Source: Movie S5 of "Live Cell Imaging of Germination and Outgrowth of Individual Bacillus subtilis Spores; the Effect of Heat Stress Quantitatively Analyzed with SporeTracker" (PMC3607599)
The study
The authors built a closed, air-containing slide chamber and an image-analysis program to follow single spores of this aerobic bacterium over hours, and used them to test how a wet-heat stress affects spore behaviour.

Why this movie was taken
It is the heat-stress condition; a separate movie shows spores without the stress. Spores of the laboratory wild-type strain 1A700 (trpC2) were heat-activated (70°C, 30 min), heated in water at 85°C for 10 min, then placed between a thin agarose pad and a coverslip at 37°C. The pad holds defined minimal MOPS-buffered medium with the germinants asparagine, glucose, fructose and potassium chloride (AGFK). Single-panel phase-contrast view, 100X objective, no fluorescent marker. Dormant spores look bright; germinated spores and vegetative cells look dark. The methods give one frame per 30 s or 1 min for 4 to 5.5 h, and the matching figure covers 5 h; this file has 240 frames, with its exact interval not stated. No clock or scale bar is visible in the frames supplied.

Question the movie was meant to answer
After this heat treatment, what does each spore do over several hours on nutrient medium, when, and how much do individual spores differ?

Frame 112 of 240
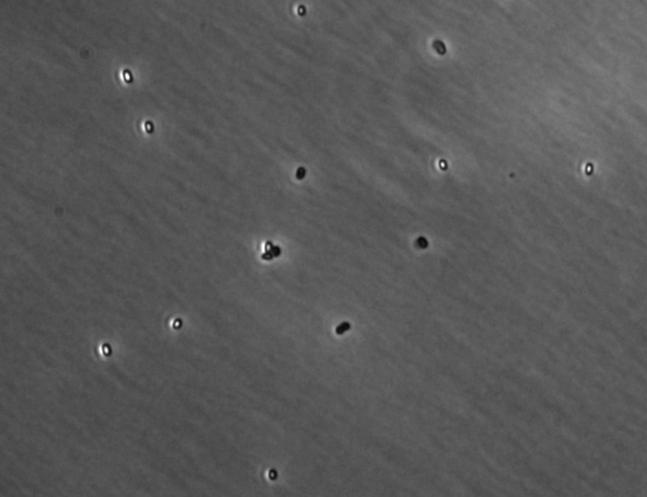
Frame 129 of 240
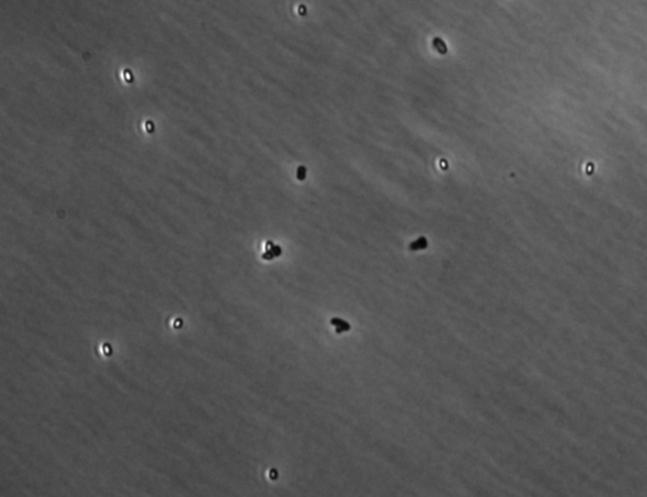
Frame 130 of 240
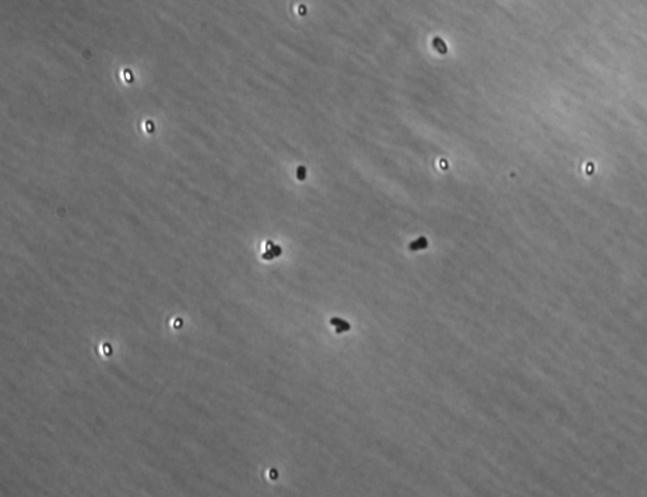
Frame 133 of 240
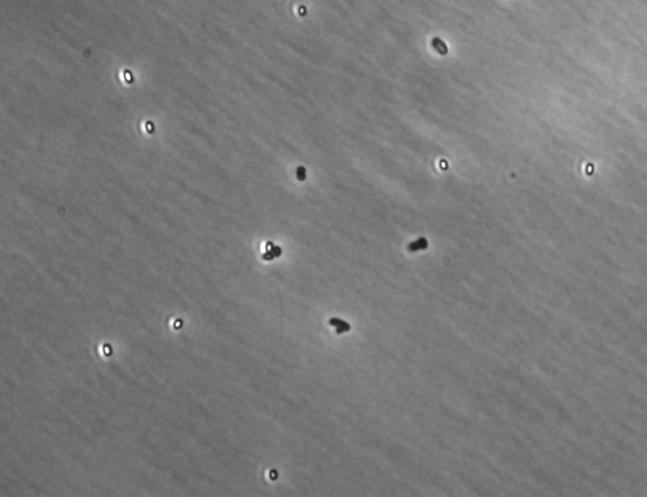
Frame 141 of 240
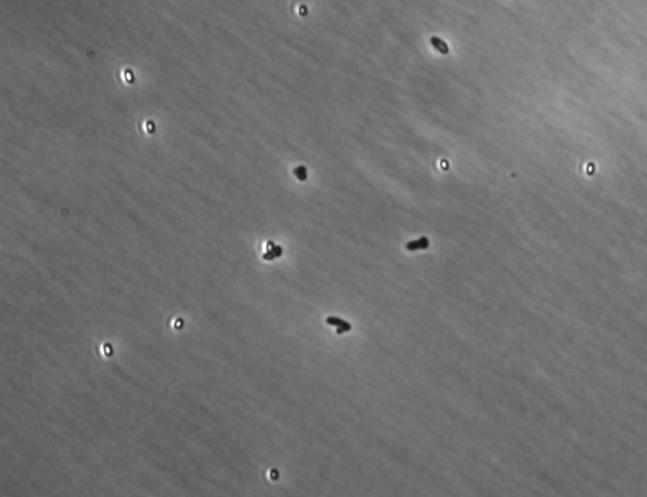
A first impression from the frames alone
All four outgrowers leave their coats in nearly the same direction. Seen: in all four lines the coat remnant lies at the same (right-hand) end and the free end advances to the opposite side, within an arc of very roughly 40-50 degrees. This holds although the parent spores lay at different angles and emerged tens of frames apart. Inference: if exit directions were independent, four in one narrow arc would be expected only about once in a hundred fields. The pattern was chosen after looking, so that figure flatters it. A shared cue could be pad shear or drying, grooves in the agarose, or an oxygen gradient from the chamber's air space. The notes describe anchoring but not this shared polarity.

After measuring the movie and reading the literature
Four hatching spores point left; cause unknown
In one microscope field, the four bacterial spores that hatched all grew broadly leftward, but they were more scattered at the moment of hatching, no shared direction was detected in the unheated movie, and four cells in one field cannot separate chance from a shared cue.

What cannot be settled comes first: there is only one heated field, with four hatching cells. No second field from the slide, rotated pad or record of the air gap exists, so a shared cue can be neither shown nor excluded.

When a Bacillus spore germinates, the growing cell must break its coat. The first reader noticed that all four hatching cells grew leftward and proposed a common cue. 4 of 4 do end on the left; the other germinated spores checked, in the cluster and at the top edge, had not grown out by the end. After drift correction, directions span 84 degrees at exit, about 53 at matched length and 27 at frame 194. So agreement is loosest at exit and tightens as cells bend and turn. Parent axes differed (39 to 127 degrees). Modes differed too: two bulge sideways, one flips out of a two-lobed body within a frame, and one slides out along its long axis.

Random directions would fit the exit arc 5% of the time and the matched-length arc 1.2%, both flattered by noticing the pattern first. If each spore only chooses a side of a fixed exit line, four alike is one chance in eight; the harsher mirror null gives 1.6%. In the unheated field, 9 of 126 four-cell subsets match the exit arc, but only 1 of 126 matches the matched-length arc and none the last. These counts speak against easy dismissal, and I lowered my confidence in chance accordingly.

The unheated movie itself shows no significant direction in nine outgrowers (R=0.36, p=0.32), or in seven without the two read by eye. It would have revealed a strong bias but could miss a moderate one, and it is another slide.

One proposed cue can be discounted. The diagonal stripes resemble pad grooves, yet they slide about 20 pixels relative to the spores, together with out-of-focus specks, while a dot in the spore plane stays put. Pad stretch finds little support: seven dormant spores keep their mutual positions. Shear is not strictly excluded, because the slide's direction would match. Oxygen is untested.

Bright spores here look axially aligned, but a lopsided halo could distort this and the four outgrowers are not clearly aligned, so I do not rely on it.

Figure 5 shows the pattern without comment (text). The nearest opened paper concerns predetermined exit sites within single clostridial spores.

Verdict: a real pattern in four cells, most likely chance (about 65%), with no cause shown.

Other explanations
1. Agarose grooves marked by the visible diagonal stripes: 3%. Stripes run at 141 deg but slide about 18-20 px right and 8 px up relative to the spores, with out-of-focus specks (5-frame steps r 0.84 and 0.89; two specks r 0.92 and 0.89), while a small in-plane dot stays with the spores. Seen: these stripes are not fixed to the spore layer. Inferred: stabilised movie, stripes in the optics or another plane. Invisible grooves are untested.
2. Pad shear, drying or stretch: 12%. For: if the stripe-to-spore slide were real shear, spores moved leftward relative to that layer, matching the exits. Against: most of it came before exit (14 px by f60-76), and the frame-to-frame jitter fits stage repositioning. Seven dormant spores keep mutual positions within about 1 px; field drift of 4-5 px falls mostly after f130, after three of four exits. No drying was seen in a test of up to 24 h, data not shown.
3. Oxygen gradient: 5%. Untested: the field's place on the pad is unknown. The pad is 1 cm wide, so I infer that the difference across a field of tens of micrometres is small.
4. Deposition aligning spores or their coat poles: 10%. Bright spores look axially aligned, R=0.71, n=12, against 0.11, n=17 in the control. But this field has a left-sided bright halo on unexited spores that could distort fitted axes, a horizontal spore in the cluster was not counted, and the four outgrowers alone have axial R=0.36. Weak evidence.
5. Imaging or drift artefact creating the exits: under 2%. The large one-frame jump is frame 82, before exits. The halo asymmetry cannot make a rod grow.
Percentages are judgements.

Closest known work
Nearest opened: PMC4521118 (passages read). Clostridium sporogenes cells emerge through an aperture at one end of the exosporium, aligned with the coat rupture and proposed to be predetermined. Same: exit site is a property of the individual spore. Different: another species with an exosporium, and nothing in the passages read about alignment between spores. Left as new: only the description of 4 of 4 neighbouring B. subtilis spores exiting broadly one way in one field.
PMC5740163 (passages read): E. coli growth guided by lines moulded in agarose. Same: pad relief can steer rods. Different: engineered grooves, vegetative cells.
Abstract openings only: PMC6002552, PMC6168669 (live imaging of B. subtilis spores) and PMC9690220 (anisotropy of agarose gels, no cells); none mentions exit direction.
Seven searches returned no report of a shared outgrowth direction. That search was limited to titles and abstracts.

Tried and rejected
- First crops used wrong coordinates and showed empty background; repeated.
- Control: automatic tips failed for c10 and c12 (merged) and c4 (touching spore). c12 dropped; c4 and c10 read by eye, and removing them does not change the result. c2 grows from both ends and was left out; c7, late or clustered outgrowers were not scored.
- My first report quoted only the 84 deg comparison with the control; the 53 deg and 27 deg ones (1 of 126 and 0 of 126) go against chance and are now given.
- My first report used dormant-spore alignment as support. The left-sided halo and the four outgrowers' low alignment make this unreliable, so I withdrew it as support.
- My first report gave a field size and a search count that were wrong or unmeasured; corrected.
- Stripe shifts had two correlation peaks; against the f5-20 reference the near-zero one was weaker after f20 (0.08-0.21 versus 0.41-0.50).
- The frame-82 jump is rigid and cannot tell software shift from stage movement.

